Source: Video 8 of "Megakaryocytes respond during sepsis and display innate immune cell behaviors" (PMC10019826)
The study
The authors count megakaryocytes (platelet precursor cells) in blood and organs of sepsis patients, and test in culture how stem cell-derived megakaryocytes and Meg-01 cells, a human megakaryoblastic leukemia line, behave when exposed to bacteria or bacterial products.

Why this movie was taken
It is one of two time-lapse movies of Meg-01 cells co-incubated with live E. coli. Single panel, transmitted light (grey) with a green channel overlaid. The caption does not explain the green; the small green rods are presumably the bacteria. The text says the E. coli in these time-lapses were stained with pHrodo, a dye that brightens in acidic surroundings, but describes it as red, and reports that Meg-01 cells autofluoresce in red and green, so the meaning of green is uncertain. The caption says the co-incubation was overnight and the video spans 4 hours; the frame interval is not stated. No clock or scale bar is visible in the frames supplied. File number and content fit Video 8, but the companion Video 7 is similar.

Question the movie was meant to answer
How do Meg-01 cells and live bacteria behave when kept together over hours, and do they interact?

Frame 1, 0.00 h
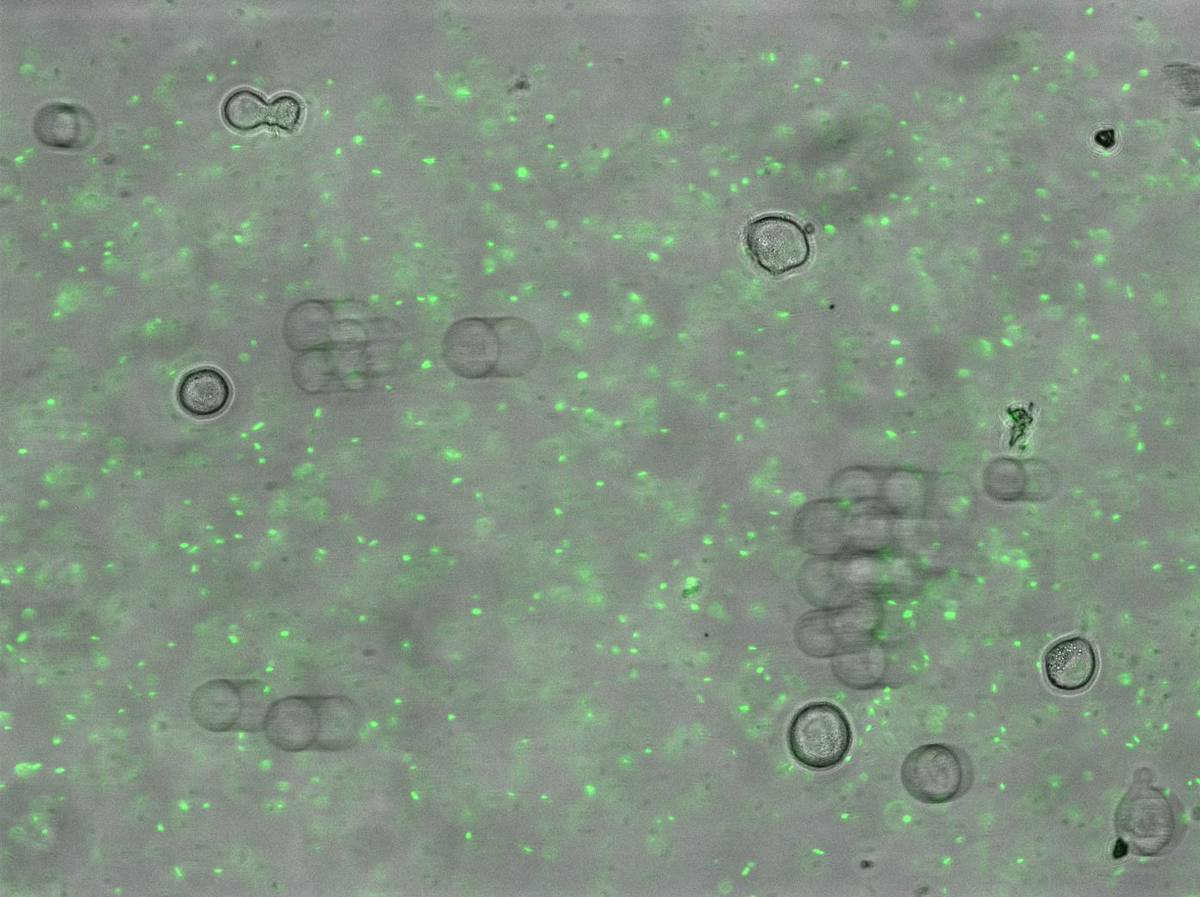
Meg-01 cells, a leukemic stand-in for megakaryocytes, share their medium with a much larger population of live E. coli. Megakaryocytes make platelets by extending cytoplasmic processes and shedding fragments, but they also carry immune receptors, including Toll-like receptors that sense bacterial products. The experiment asks whether such cells bind, engulf or otherwise react to bacteria, or are harmed by them, over hours of contact.

At the start, the Meg-01 cells are mostly round and unspread, as expected of a line that grows largely in suspension. Several look repeated and blurred sideways, probably because loosely held cells moved during image acquisition, so those outlines do not give reliable cell numbers or shapes. The sharper cells have intact borders and granular cytoplasm. One has its granules or vacuoles gathered on one side, one bears a small bud, and another is dumbbell-shaped, which could be late division, a large bleb or two touching cells.

Fluorescent rods, presumably E. coli, lie singly or in small groups throughout the medium, without obvious enrichment around the cells. The clearest cell interiors lack comparable bright rods, so uptake is not evident. Because bacteria outside cells already shine, brightness alone cannot be read as acidification inside a phagosome.

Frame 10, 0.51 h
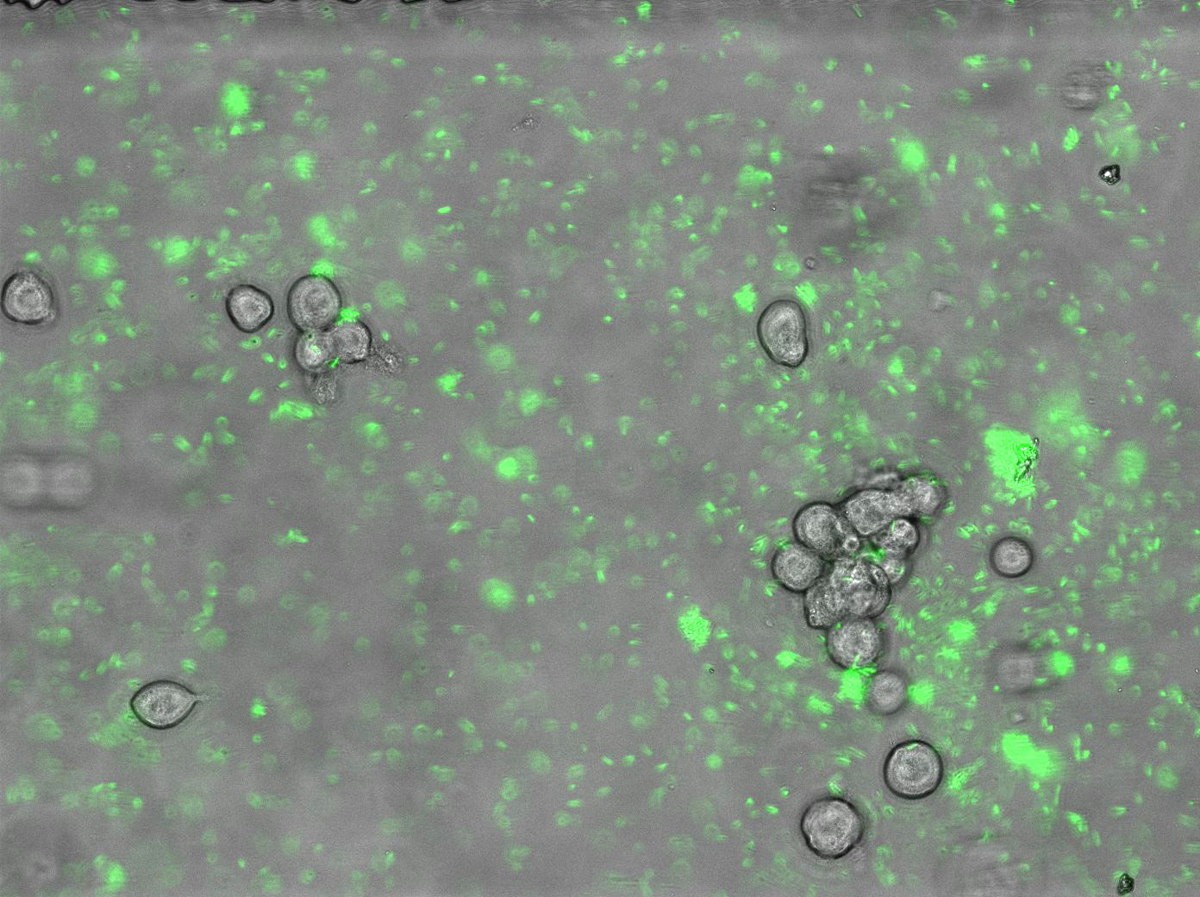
The E. coli are moving from a dispersed population into aggregates. Small groups become dense masses from about 0.2 h, the largest on a piece of debris. These masses grow faster than division alone would readily allow, so bacteria are probably sticking together and gathering at surfaces, with some growth. Some masses touch Meg-01 cells, but others form in open medium, so this is not specific capture by the cells. Rods overlying the large cell cluster could be above, below or inside it.

The Meg-01 cells remain responsive: several single cells flatten into angular, thinly attached shapes, then round up within minutes, and one now keeps a short pointed tail. This suggests actin-driven adhesion and retraction, perhaps a response to bacteria, though it may be ordinary behaviour. No proplatelet-like extension is evident. In the smaller cluster, a neighbouring cell joins and later a cell separates, so contacts are loose. The blurred stack at the start was largely a genuine cluster, now sharp.

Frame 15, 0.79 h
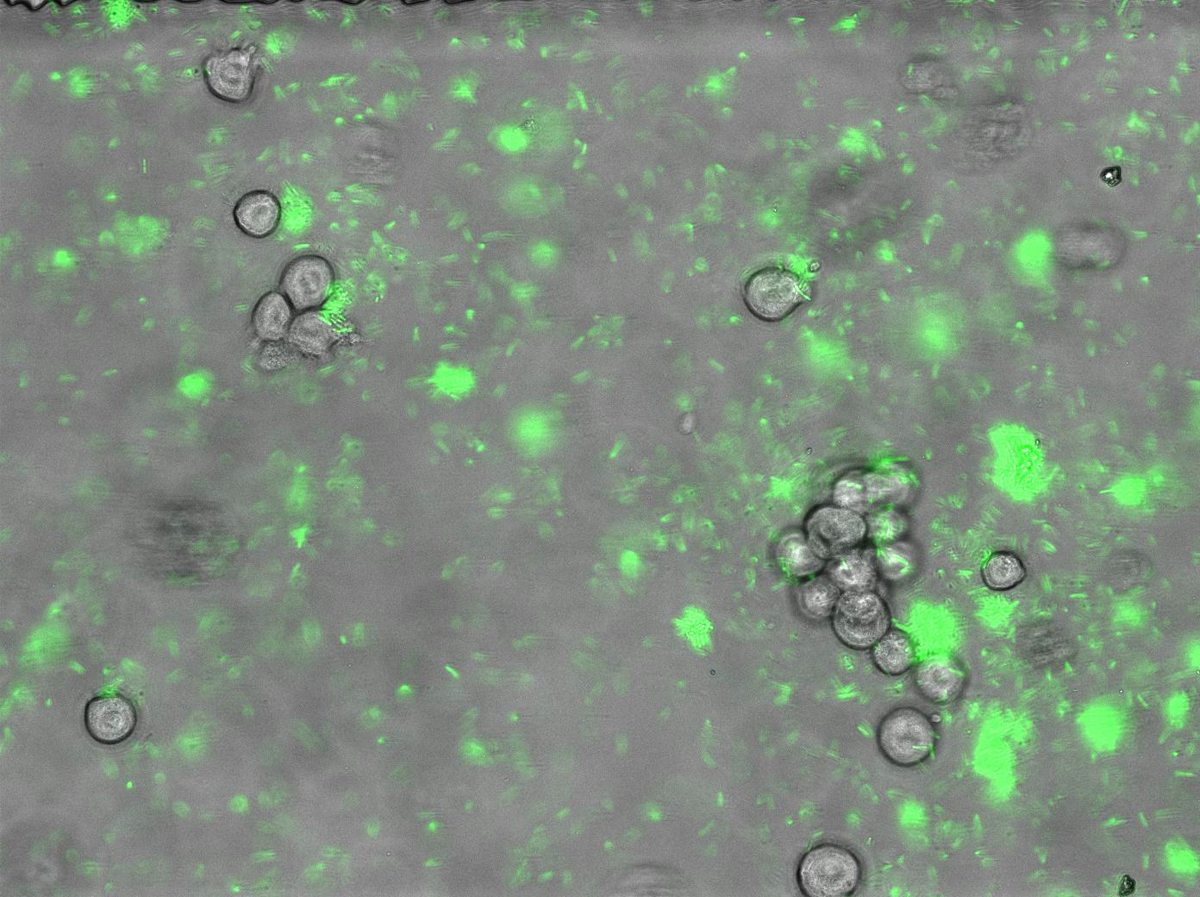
The E. coli are consolidating into fewer, larger aggregates while dispersed rods thin out, which favours clumping over growth alone. Beside the lower end of the large Meg-01 cluster, small groups merge from about 0.62 h into one dense mass. A separate cell drifts in and now borders both this mass and the cluster, so bacteria may help bridge cells, though chance contact is possible. Masses in open medium enlarge too.

One single Meg-01 cell rounds up with bacteria still on its side, suggesting attachment. In the large cluster, cells shift against one another, and some on the flank facing the bacteria carry brighter signal. That could be surface binding, uptake, overlying rods or autofluorescence.

The tailed cell has retracted its process by 0.56 h, so this was not a lasting extension. A cell joins the smaller cluster, then leaves. Another travels several cell diameters while changing shape, perhaps crawling, perhaps carried by flow. No cell visibly lyses.

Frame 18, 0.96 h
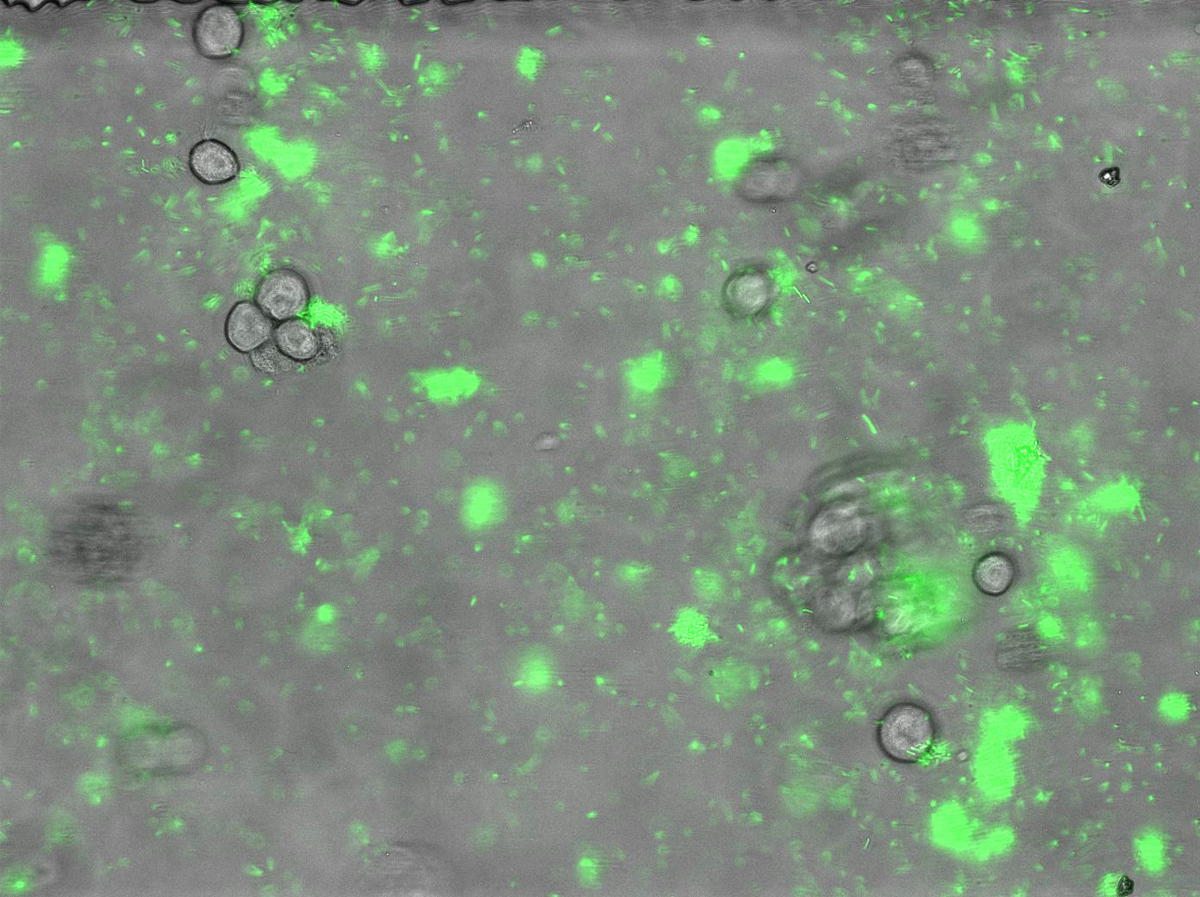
The large Meg-01 cluster is rearranging as one loose, three-dimensional body, and its bacterial mass appears to go with it. The short chain of cells at its lower end lifts out of focus from about 0.85 h and draws in toward the main group, while the adjoining E. coli mass blurs too and ends over the same flank. That shared displacement strengthens the case for adhesion, though passive tumbling could carry both. Because the cluster is blurred by 0.96 h, neither fusion, lysis nor uptake can be judged.

The large single cell below gains a compact group of rods at its edge, after bacteria gather nearby at 0.90 h; its border stays smooth, so this looks like surface contact. In the smaller cluster, the bacterial mass stays lodged against the same cells throughout, suggesting stable attachment. The granular, poorly outlined material beneath them could be a damaged cell or debris.

Away from cells, aggregates continue to drift and merge, so clumping still does not require Meg-01 cells.

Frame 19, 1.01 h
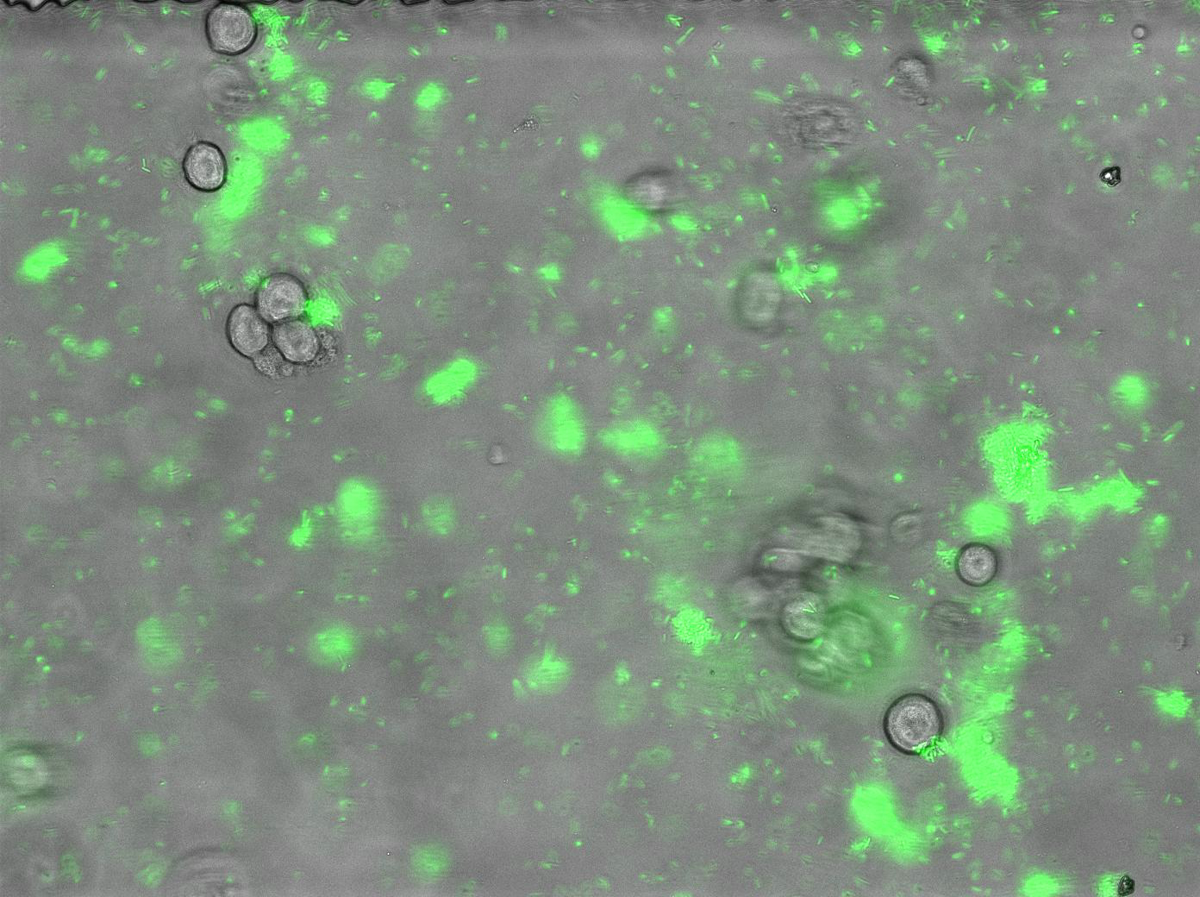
Bacteria stay close to several Meg-01 cells as those cells move, but not every contact looks like attachment. The large single cell shifts slightly, while its compact tuft of E. coli stays nearly in place against the lower edge, so these rods could be held by the chamber floor and not by the cell. A much bigger aggregate now lies almost against that tuft, so anchored bacteria could become a docking site for more. The smaller cell nearby now also has a small group of rods beside it, though this may be chance.

A cell in the upper middle appears to drift several diameters with its bacterial mass still alongside but turned around it. That suggests adhesion, although free aggregates drift the same way. The large cluster keeps tumbling, with its bacterial glow over the lower cells. One cell there is clearer and has rods across it, but their depth is unknown, so this is not proof of uptake.

In the smaller cluster, the granular material looks more bubbly beside three intact cells, perhaps a blebbing, dying cell, though focus could contribute.

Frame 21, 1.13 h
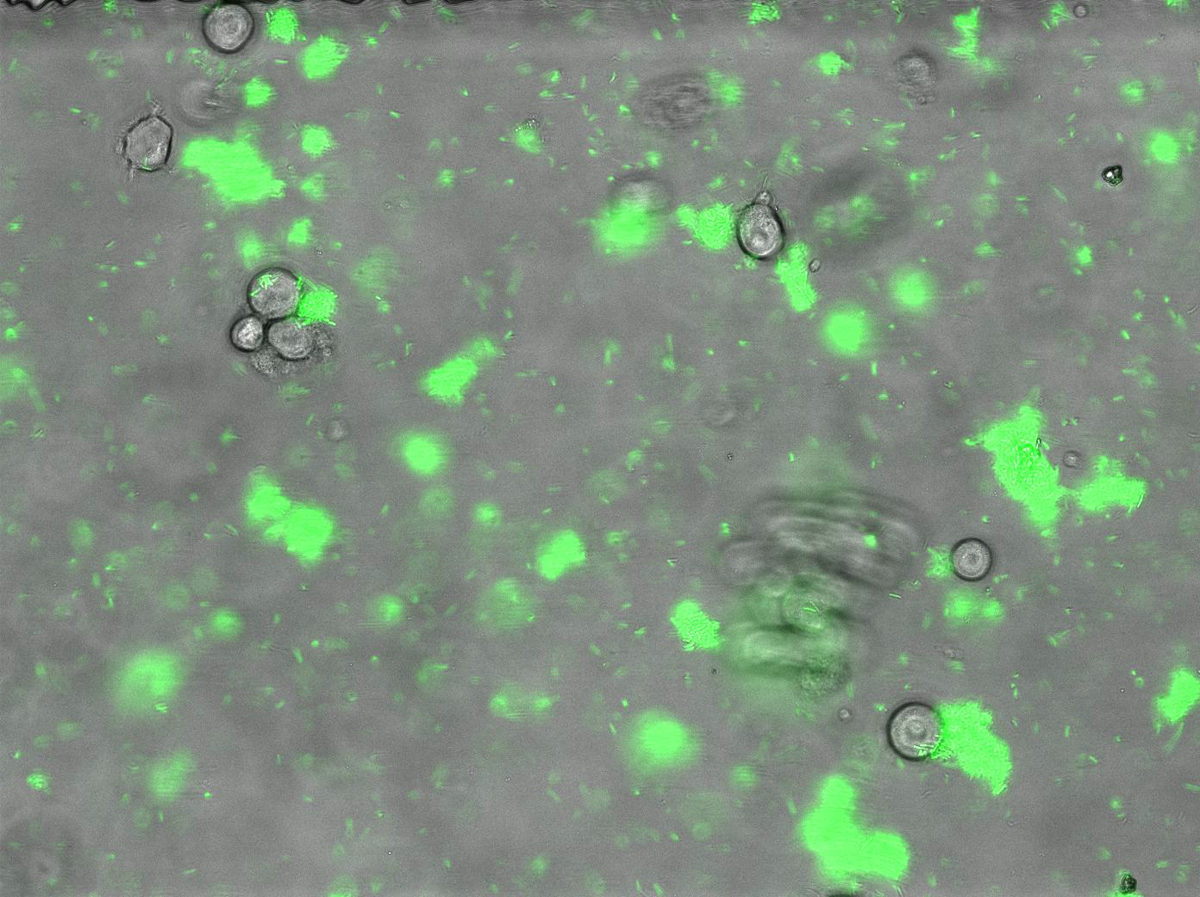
E. coli aggregates are settling beside Meg-01 cells, but some apparent attachment looks like bacteria stuck to the chamber floor. Two rods in a V over a large-cluster cell stay sharp and in place while the blurred cells shift, arguing against uptake there. The large single cell likewise moves over its nearly stationary tuft and partly back, so those rods too are probably held by the floor. The neighbouring big aggregate now abuts this cell, perhaps docking on anchored rods. The smaller cell nearby keeps its tuft, making chance less likely.

Meg-01 cells still change shape quickly. The upper-left cell goes from round to angular with fine projections, suggesting actin-driven spreading. A smaller-cluster cell becomes pointed, then much smaller and rounder, perhaps contracting, dying or tilting. The upper-middle cell comes into focus with a small bud, possibly a bleb, between two bacterial masses. A granular, faintly fluorescent body emerges at the large cluster's lower edge, possibly a damaged cell or debris; lysis itself is not visible.

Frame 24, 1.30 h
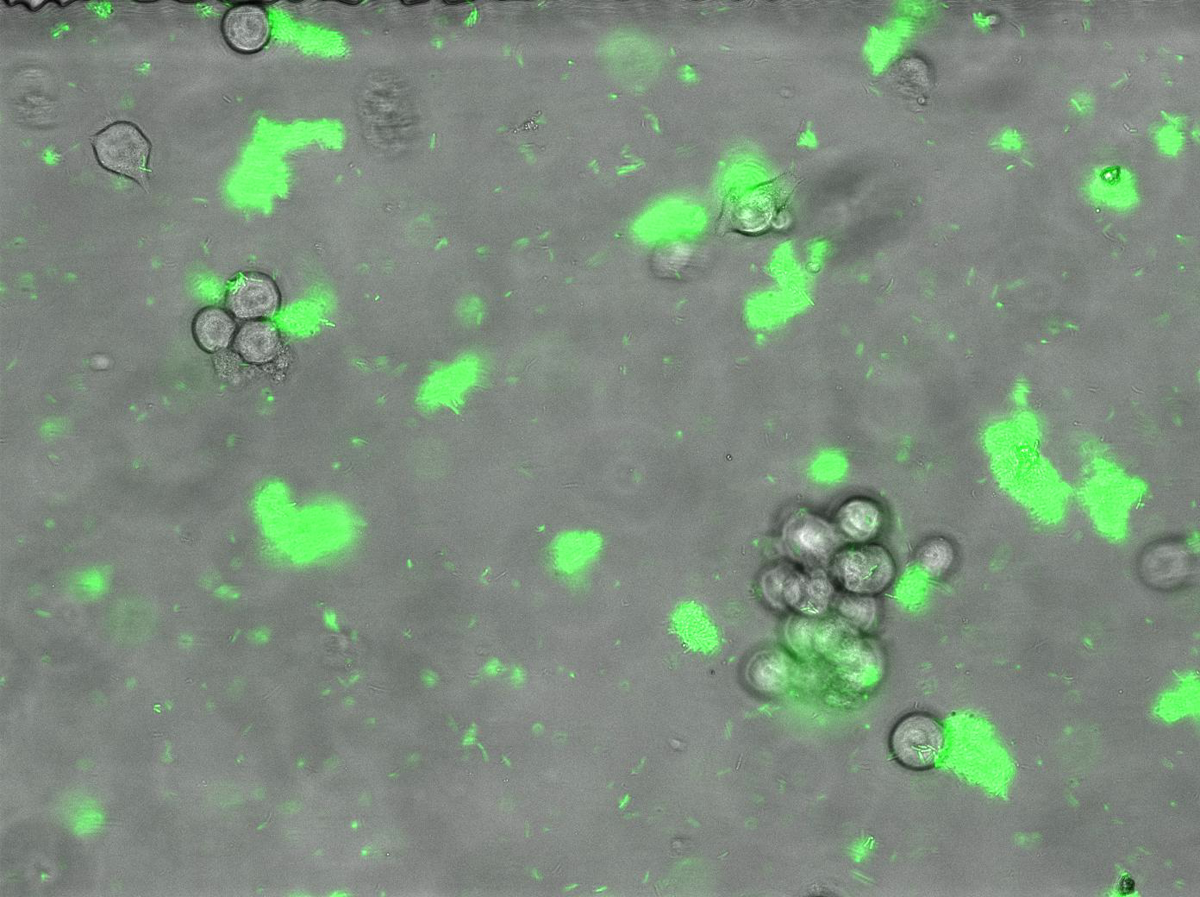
The Meg-01 cells are still intact and mechanically active as E. coli gather into fewer, larger masses. The upper-middle cell shows this best: from 1.18 h it extends thin, veil-like membrane beside a persistent bud, and by 1.30 h pointed sheets flank the bacterial mass overlapping it. This is probably actin-driven spreading, perhaps triggered by contact, but the mass is out of focus, so engulfment is not shown.

The smaller cell near the large cluster lifts from the focal plane and moves toward it with bacteria alongside, leaving a mass lodged between them. That supports adhesion and possible bridging. The refocused cluster contains many separate, rounded cells, arguing against wholesale fusion or lysis. Rods over one of its cells keep their place while the cells shift, so they are probably floor-attached.

The shrunken smaller-cluster cell regains its size by 1.24 h, so death now looks unlikely; it had contracted or tilted. The upper-left cell stays spread and becomes teardrop-shaped.

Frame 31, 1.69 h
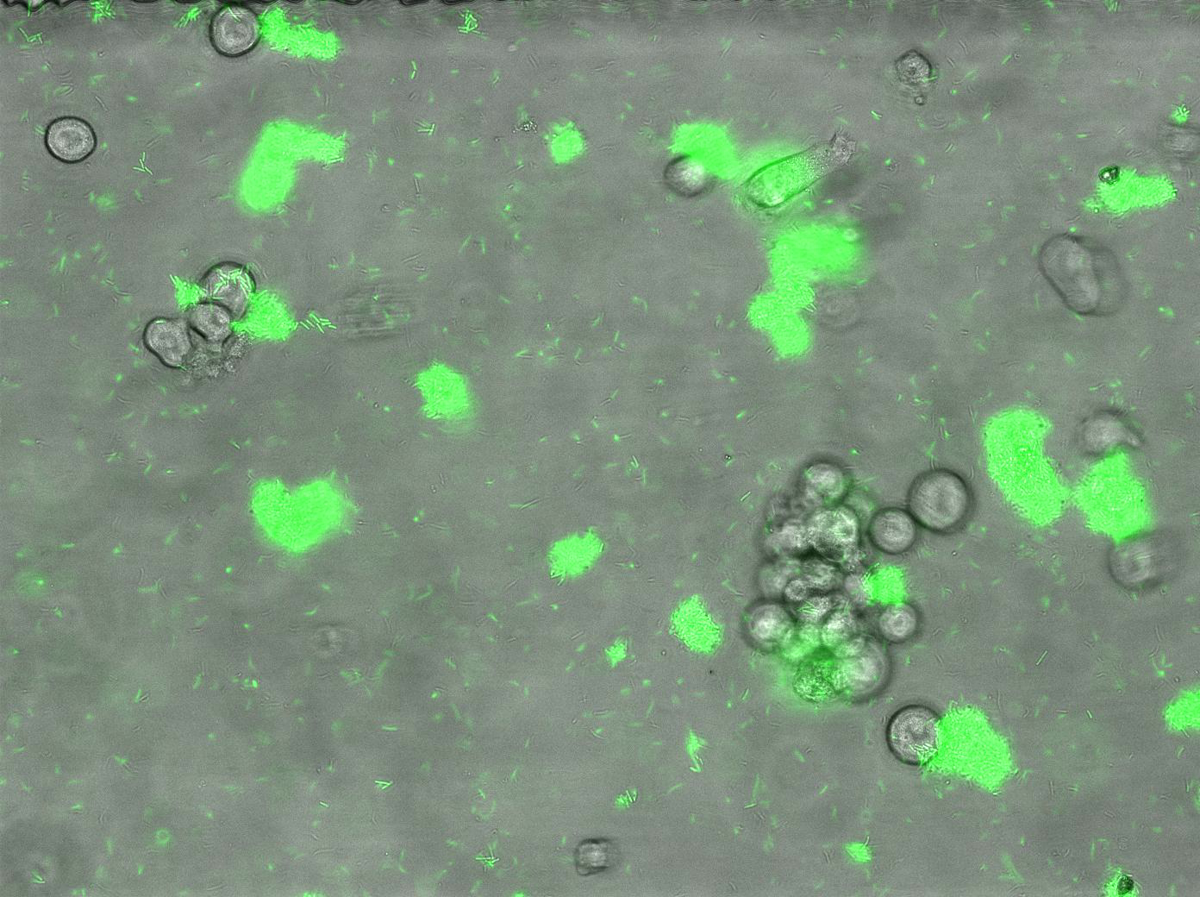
The upper-middle Meg-01 cell is turning from a round body into a polarised one. It extends a process away from its main body by 1.35 h, reshapes between sheets and points, and by 1.69 h is elongated with a broad, granular-tipped extension. Repeated protrusion and retraction favours actin-driven spreading; the process lacks the thin, beaded form of a proplatelet. Bacterial signal overlies it out of focus, so engulfment remains unproven. The upper-left cell does the reverse, staying teardrop-shaped until 1.63 h and then rounding up, so its adhesion is reversible.

A loosely joined pair of cells drifts in from about 1.35 h and comes to rest against the large cluster, which grows by recruitment. The smaller bacteria-bearing cell circles its mass without leaving it, and another aggregate now sits between two cells, again suggesting bridging.

E. coli aggregates grow by docking: the chain below the upper-middle cell abruptly gains a large lobe between 1.58 and 1.63 h, too fast for division. Many free rods are visible with little fluorescence, so signal probably undercounts dispersed bacteria. The fluorescent haze in the medium has nearly doubled since 1.35 h; unfocused bacteria may be multiplying above the floor, though dye or medium fluorescence could also do this.

